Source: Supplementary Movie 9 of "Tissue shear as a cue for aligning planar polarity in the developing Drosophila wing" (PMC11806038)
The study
The authors image the wing epithelium of living Drosophila pupae, and alter tissue stress, cell flow or cell adhesion, to ask how mechanical cues relate to the behaviour of the core planar polarity protein Frizzled (Fz).

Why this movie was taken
It belongs to the tests of cell adhesion. The wings are p120ctn mutant, a genotype with raised E-Cadherin turnover and thought to have weaker cell-cell adhesion. Fz::EGFP (grey) marks cell junctions. Three panels, proximal wing region: left 24-26, middle 28-30, right 32-34 hours after puparium formation (hAPF), played in parallel, each with its own printed clock. Coloured dots are tracked cells, one colour per row along the image y-axis (blue top to red bottom); colour is row identity only. Lines trailing the dots are cell trajectories. By the paper's convention proximal is left and anterior is bottom. 9 frames, apparently 15 min apart; no scale bar.

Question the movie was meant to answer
How do rows of cells move, in direction and speed relative to one another, in p120ctn mutant wings at each of the three stages?

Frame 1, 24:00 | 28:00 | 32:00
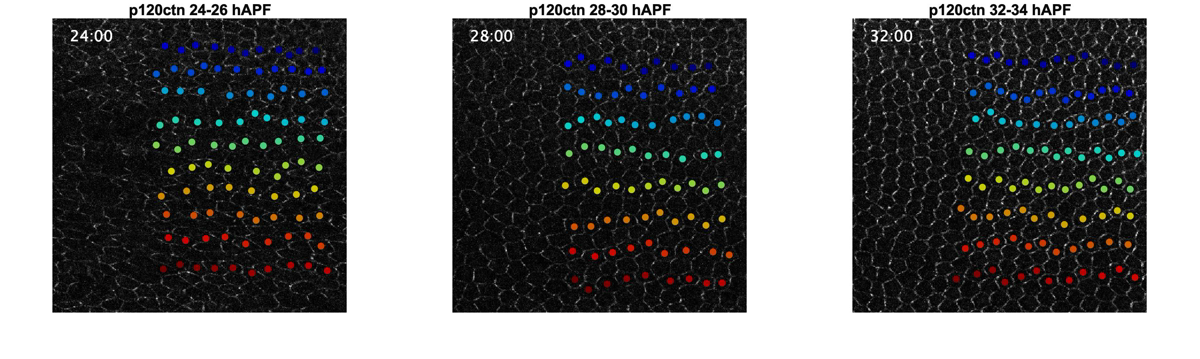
The pupal wing blade is an epithelial sheet held together by E-Cadherin junctions. In normal wings, hinge contraction pulls on the blade while extracellular matrix anchors its margin to the cuticle (PMC4574473), so cells stretch along the proximal-distal axis, flow toward the hinge, exchange neighbours and gradually pack into hexagons. Meanwhile Fz accumulates at distal cell edges and couples across junctions to Strabismus/Van Gogh on the neighbour's proximal side. p120-catenin binds E-Cadherin's cytoplasmic tail and tunes its turnover. The study treats its loss in this wing as raising turnover and loosening junctions, although in fly embryos and wing discs loss reduces E-Cadherin endocytosis (PMC4760304), so the adhesion effect should be held loosely. Tracking the rows tests how they move past each other.

At 24 h the cells appear drawn out proximal-distally, and Fz::EGFP is patchy, slightly stronger on short transverse and oblique junctions than along the long sides. That fits tissue under anisotropic stress with polarity already forming, though EGFP alone cannot tell which cell at a junction holds the Fz. At 28 h, outlines are rounder, and by 32 h cells are more compact and evenly packed, with Fz tracing much of the network, strongest on transverse junctions. Brightness between panels may partly reflect acquisition or display. The tracked rows start roughly parallel to the proximal-distal axis; with no trajectories yet, flow cannot be judged.

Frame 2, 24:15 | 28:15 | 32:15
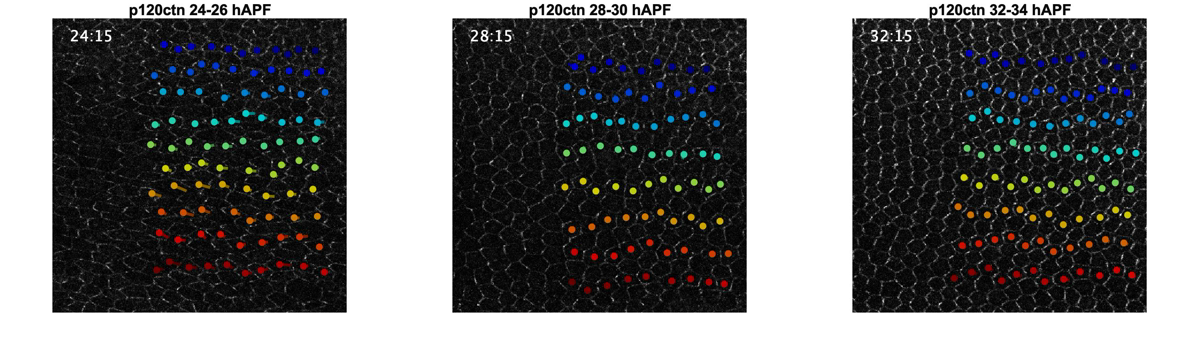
At 24 h the mutant epithelium is already flowing toward the hinge, and not as a rigid block. Nearly all tracked cells shift proximally, the fastest by a half to two-thirds of a cell spacing in 15 min. Cells in the middle and anterior rows generally travel further than those in the most posterior rows, so neighbouring rows are beginning to shear. Several anterior cells, mostly near the proximal end of the tracked patch, also veer slightly posteriorly. In some middle rows the proximal cells outrun the distal ones, hinting at local stretching along the flow.

Hinge contraction is the likely pull. The wild-type proximal wing of the same study, at the same age, shows the same anterior-led gradient, so looser junctions are not needed to explain the shear; no neighbour exchange is clear. At 28 h the tissue shows no net proximal movement, while at 32 h every row shifts proximally by a similar small step, about a sixth of a spacing. One interval cannot separate such a uniform step from drift.

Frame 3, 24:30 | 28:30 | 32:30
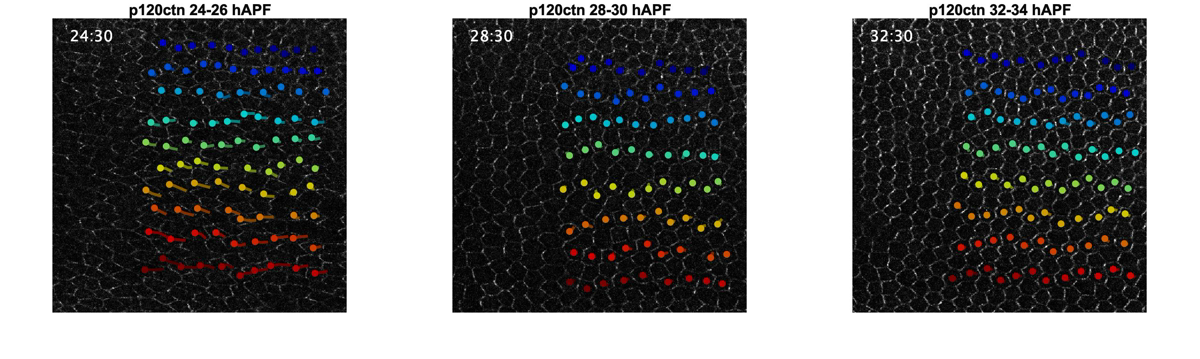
The 24 h epithelium keeps flowing toward the hinge, and the shear between rows builds. Anterior cells have now travelled furthest, the leaders about one cell spacing in 30 min, while the two most posterior rows have advanced only about a seventh to a quarter of a spacing. Several of the fastest cells of the first interval slow down here while the two most anterior rows keep their pace, so individual cells move unevenly within a steadier tissue flow.

Direction also varies: proximal cells in the middle and anterior rows veer posteriorly, whereas some distal cells in one anterior row drift slightly anteriorly. In two middle-to-anterior rows, a gap widens where distal cells nearly stall behind faster proximal ones. Local stretching or early neighbour rearrangement could explain this, as could a tracking error; no exchange is resolved. Weaker adhesion might permit such slippage, but wild-type rows shear comparably at this age.

At 28 h the more anterior rows take a small proximal step, under a fifth of a spacing, and the others barely move; at 32 h all rows creep by less than a tenth. In wild-type wings the blade goes on deforming until about 32 h (PMC4574473), so slow motion here need not mean a finished flow.

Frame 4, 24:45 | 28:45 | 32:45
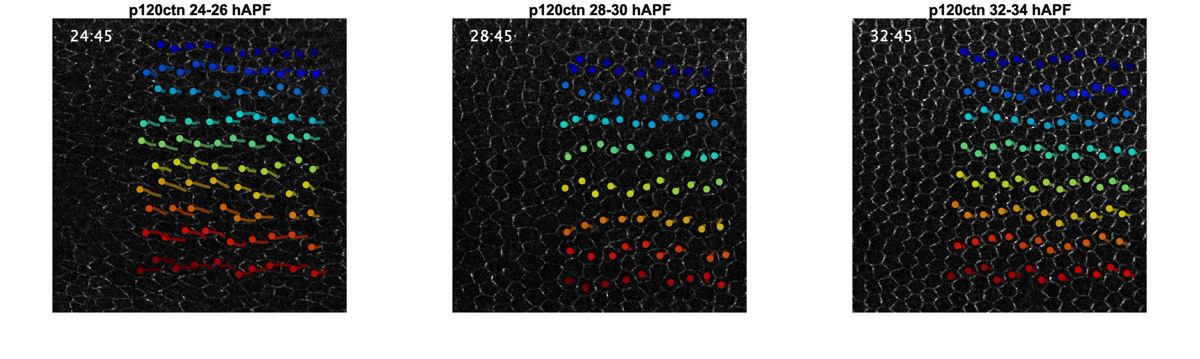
At 24 h the proximal flow now recruits more of the posterior tissue. Cells in the second most posterior row, slow until now, advance about a quarter of a spacing, as fast as many middle-row cells, while the outermost posterior row still lags and some of its distal cells slip back. Middle and anterior cells keep their lead, with the longest tracks now about one and a quarter cell spacings after 45 min, but the speed difference between most rows narrows. The rows therefore do not hold fixed speeds; they speed up and slow down out of step with one another. Pull from the hinge may spread through junctions that still transmit force in the mutant, although changing local resistance could give the same pattern.

Distal cells in the newly moving row veer anteriorly, while many middle and anterior cells still angle posteriorly. Of the two rows with stalled distal cells, one resumes moving and the other still lags, so uneven, stop-start motion explains part of the earlier gap. No neighbour exchange is resolved.

At 28 h cells barely shift; at 32 h they creep slightly proximally, with row spacing preserved.

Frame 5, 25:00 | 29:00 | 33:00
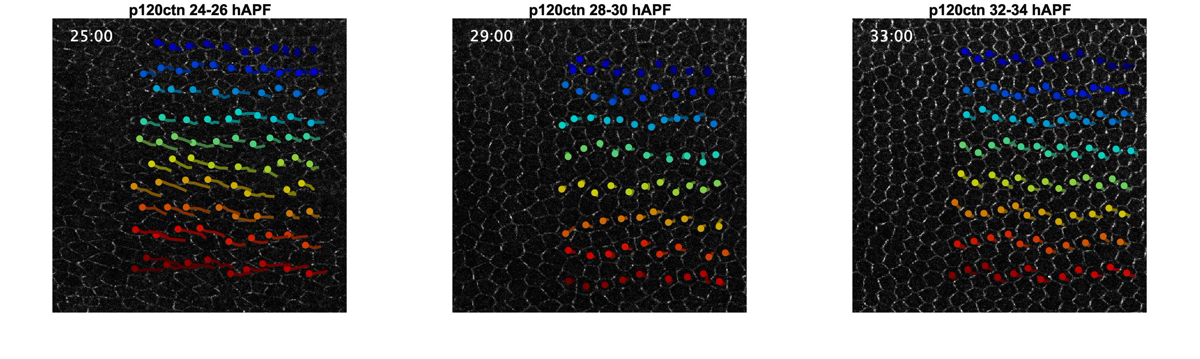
At 24 h the posterior and middle tissue loses momentum while the anterior rows keep moving toward the hinge, so shear grows again. The anterior-most row advances fairly evenly, by about 0.4 of a cell spacing, and the longest anterior tracks now reach about one and three-quarter spacings. Posterior rows barely shift, and the middle rows nearest them advance only a tenth of a spacing or less. The posterior recruitment in my last note therefore looks like a brief surge rather than lasting entrainment.

The tissue also deforms along some rows. In the two rows next to the anterior-most one, proximal cells clearly outrun those midway along. In a middle-to-anterior row, one cell jumps closer to its proximal neighbour, leaving a wider gap behind it. A few cells in two middle rows step slightly back distally. Uneven hinge pull, local stretch and recoil, or shifting resistance could all contribute, as could tracking error. Such pauses are not special to the mutant: wild-type cells of this age also stall and step back. No neighbour exchange is resolved.

At 28 h and 32 h cells shift by well under a tenth of a spacing; the slight creep at 32 h does not clearly continue.

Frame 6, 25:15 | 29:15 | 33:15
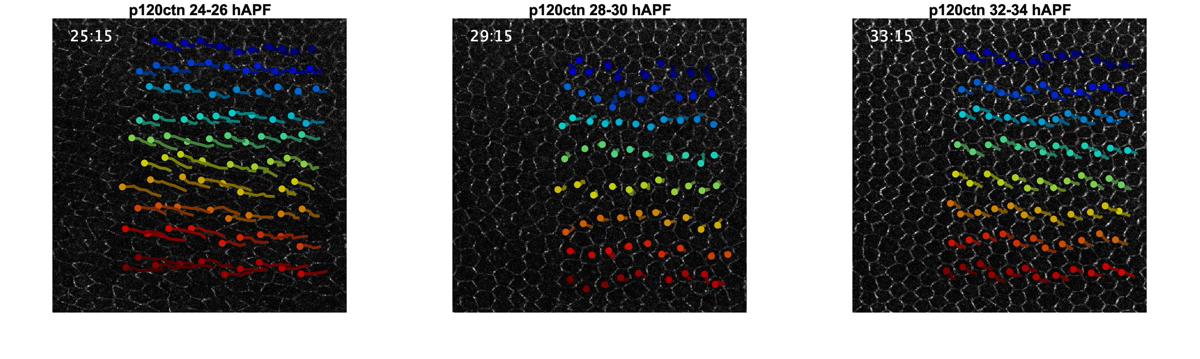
The 24 h epithelium surges toward the hinge, now more coherently. Middle and anterior rows advance at similar speeds, mostly about 0.4 of a cell spacing, and the anterior rows travel almost straight proximally, with less of the earlier posterior veer. The posterior rows, nearly stopped before, also speed up, the outermost to its fastest step so far, but cover about half the distance of the leading rows, so shear is concentrated between posterior and middle tissue. Distal cells in a middle row that had lagged or stepped back now surge ahead, so their stalls were temporary, and the mutant sheet still transmits enough force to move many rows together; a shared shift of the sample could add to so general a step. One gap among distal cells of a middle-to-anterior row persists, perhaps from lasting stretch or a missing track; no neighbour exchange is resolved.

At 32 h, nearly every row shifts proximally by a similar amount, about a quarter of a cell spacing. Late collective flow is plausible, though sample drift could look the same. The 28 h tissue has no net flow along the proximal-distal axis, but its two most posterior rows slip anteriorly by about 0.15 of a spacing, drawing closer to the others.

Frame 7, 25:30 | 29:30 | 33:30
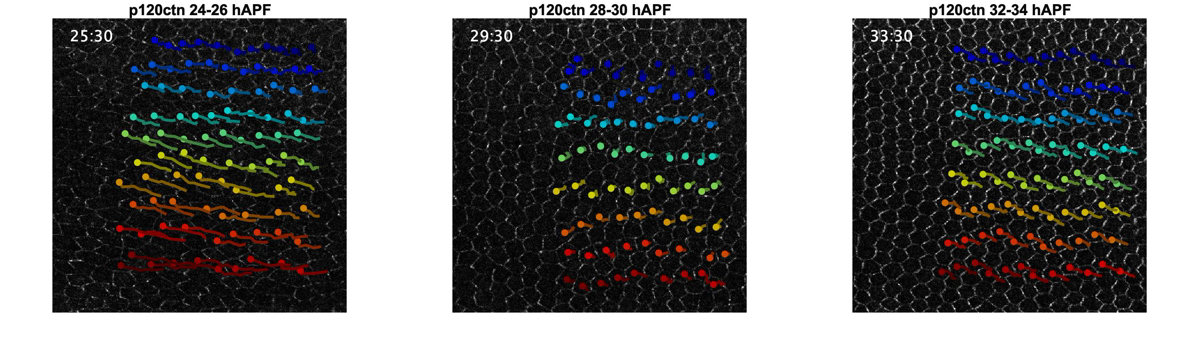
The 24 h epithelium keeps flowing toward the hinge but slows, with most cells advancing about a fifth to a quarter of a cell spacing. The third most posterior row now nearly matches many middle rows, so shear there eases, while the outermost posterior row still lags. The two most anterior rows move slowest at their distal ends, suggesting modest stretch along the flow. Many middle and anterior cells again veer posteriorly, so the straighter motion in my last note was temporary.

One middle row breaks the pattern: its two most proximal cells advance while the next two stall or step back distally, widening a gap. Local recoil, a shape change that shifts cell centres, or tracking error could explain this; weak adhesion is possible, but no neighbour exchange is resolved.

At 32 h, most cells continue a small proximal shift, about a quarter of a spacing, with row spacing preserved, making slow collective flow more plausible, though steady drift remains possible. The 28 h tissue now begins to creep proximally in every row, by about an eighth of a spacing on average.

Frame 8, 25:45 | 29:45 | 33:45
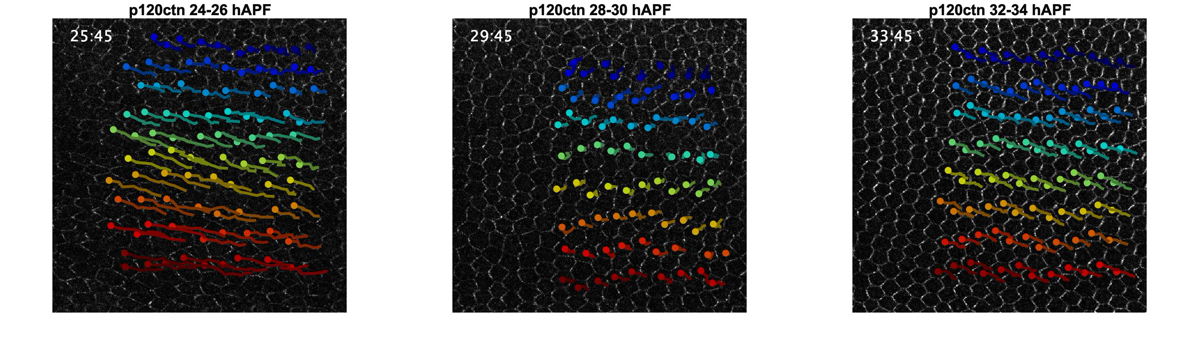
At 24 h the flow toward the hinge picks up again, mainly in the middle and anterior tissue. Many of these cells advance a third to over half a cell spacing, while the third most posterior row drops back to a small step and the most posterior cells barely move. Shear there sharpens again, so its easing in my last note was temporary.

In the anterior-most row the pattern reverses: distal cells now move fastest, while the leading cell steps back distally and the cell behind it, on its posterior side, draws level. Tissue that looked stretched is closing up, and the two cells now sit side by side across the flow rather than one behind the other. In two adjacent middle rows, proximal cells outrun those behind, and gaps widen at a similar position, which looks more like shared local stretch than isolated tracking errors. Pulsed or uneven force transmission could explain both; weaker adhesion remains a guess, and no neighbour exchange is resolved in the junctions.

At 32 h proximal creep continues at about a fifth of a spacing, slightly more in middle and anterior rows. The 28 h tissue keeps creeping at about an eighth, while its posterior rows shift anteriorly and its anterior rows posteriorly, so the rows draw together.

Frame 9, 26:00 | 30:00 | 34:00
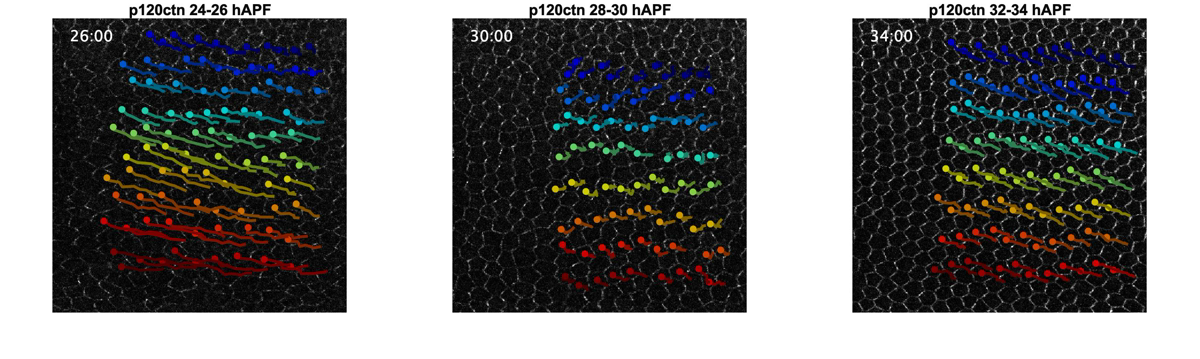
The 24 h epithelium loses speed through much of its middle, while posterior tissue near the hinge picks up. Proximal cells in the three most posterior rows advance up to about 0.4 of a spacing, as fast as or faster than many middle cells, so shear eases locally. Most cells also veer posteriorly. In one middle row the leading cell advances while two followers step back distally; in the next, leaders stall while followers catch up. In the anterior-most row the second cell overtakes the leader, a local rearrangement of row order, though no junction change is resolved. Uneven force transmission is likely; centroid or tracking errors remain possible.

Over two hours, middle and anterior rows have travelled about one and a half to nearly three spacings, posterior rows about 0.7 to 1.1. At 28 h the last step is the largest yet, bringing the total to about 0.6 of a spacing, with posterior and anterior rows converging. The 32 h tissue has moved about 1.4 spacings as parallel rows, and now tilts posteriorly, more in its posterior rows, which uniform drift would not give. Shear is thus strongest early. Wild-type rows shear similarly at 24 h, so weaker adhesion need not cause it.

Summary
The wing blade is a junction-linked sheet, so a pull from the contracting hinge can spread through E-Cadherin contacts and carry cells proximally. That cause is known from other work; here only the motion is visible. From 24:00 to 26:00 the p120ctn mutant tissue flowed in pulses toward the hinge, with a posterior veer. Middle and anterior rows led, their proximal cells covering about two to three cell spacings, against roughly one in the outermost posterior row. Individual cells moved in fits and starts; rows stalled near 25:00 and surged by 25:15 and 25:45. From 28:00 to 30:00 cells hardly moved at first, then crept proximally after 29:15, reaching about 0.6 of a spacing, while posterior rows shifted anteriorly and anterior rows posteriorly, narrowing the tracked patch by about 5%. From 32:00 to 34:00 rows moved together proximally and posteriorly, about 1.4 spacings, while cells looked compact and regularly packed. Fz::EGFP outlined junctions throughout, patchily at 24 h and more continuously later. In the anterior-most row at 24-26 h one cell overtook its leader; no neighbour exchange was resolved in the junctions.

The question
At 24-26 hAPF rows move proximally with a posterior tilt of about 15 degrees, at clearly different speeds: middle and anterior rows outpace the outermost posterior ones, producing shear (compare 24:00, 25:00 and 26:00). At 28-30 hAPF motion is small and rows differ little in proximal speed, but they converge along the anterior-posterior axis (28:00 against 30:00). At 32-34 hAPF rows share direction and similar speed, with little shear (33:00 to 34:00). Small late motions could include drift. This movie alone cannot show an effect of adhesion. Against the companion wild-type movie (Supplementary Movie 1), the 24-26 h shear is about as strong, so weaker adhesion is not needed for it. The difference comes later: wild-type rows at 28-30 h still travel about one and a half to three spacings with strong anterior-led shear, which the mutant rows nearly lack. That is one wing per stage, so it is a lead, not proof.

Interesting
1. At 24-26 h, proximal cells travel further than distal ones, lengthening the tracked patch by about 14%. The wild-type patch lengthens similarly. The tissue is probably stretching along the flow, through cell elongation or neighbour exchange. I am fairly confident of the lengthening, not its cause. Segmenting cells and separating the two contributions, in mutant and wild type, would test it.

2. Proximal motion is about twice as great at 32-34 h as at 28-30 h in the mutant, whereas in the companion wild-type movie it is greater at 28-30 h. Either the mutant flow pauses around 28 h, or wings differ in staging or drift. Confidence is low to moderate, since each stage appears to be a separate recording. Replicate wings with fixed cuticle landmarks, or one wing filmed from 26 to 34 h, would test this.

3. Fz::EGFP is clearly stronger on transverse than on longitudinal junctions at 32 h, a contrast only faint at 24 h, suggesting that polarity survives loss of p120-catenin. Confidence is moderate, as display settings may differ and cell identity is unresolved. Polarity measurements against wild type, plus mosaic Fz::EGFP to identify the contributing cell, would test it.

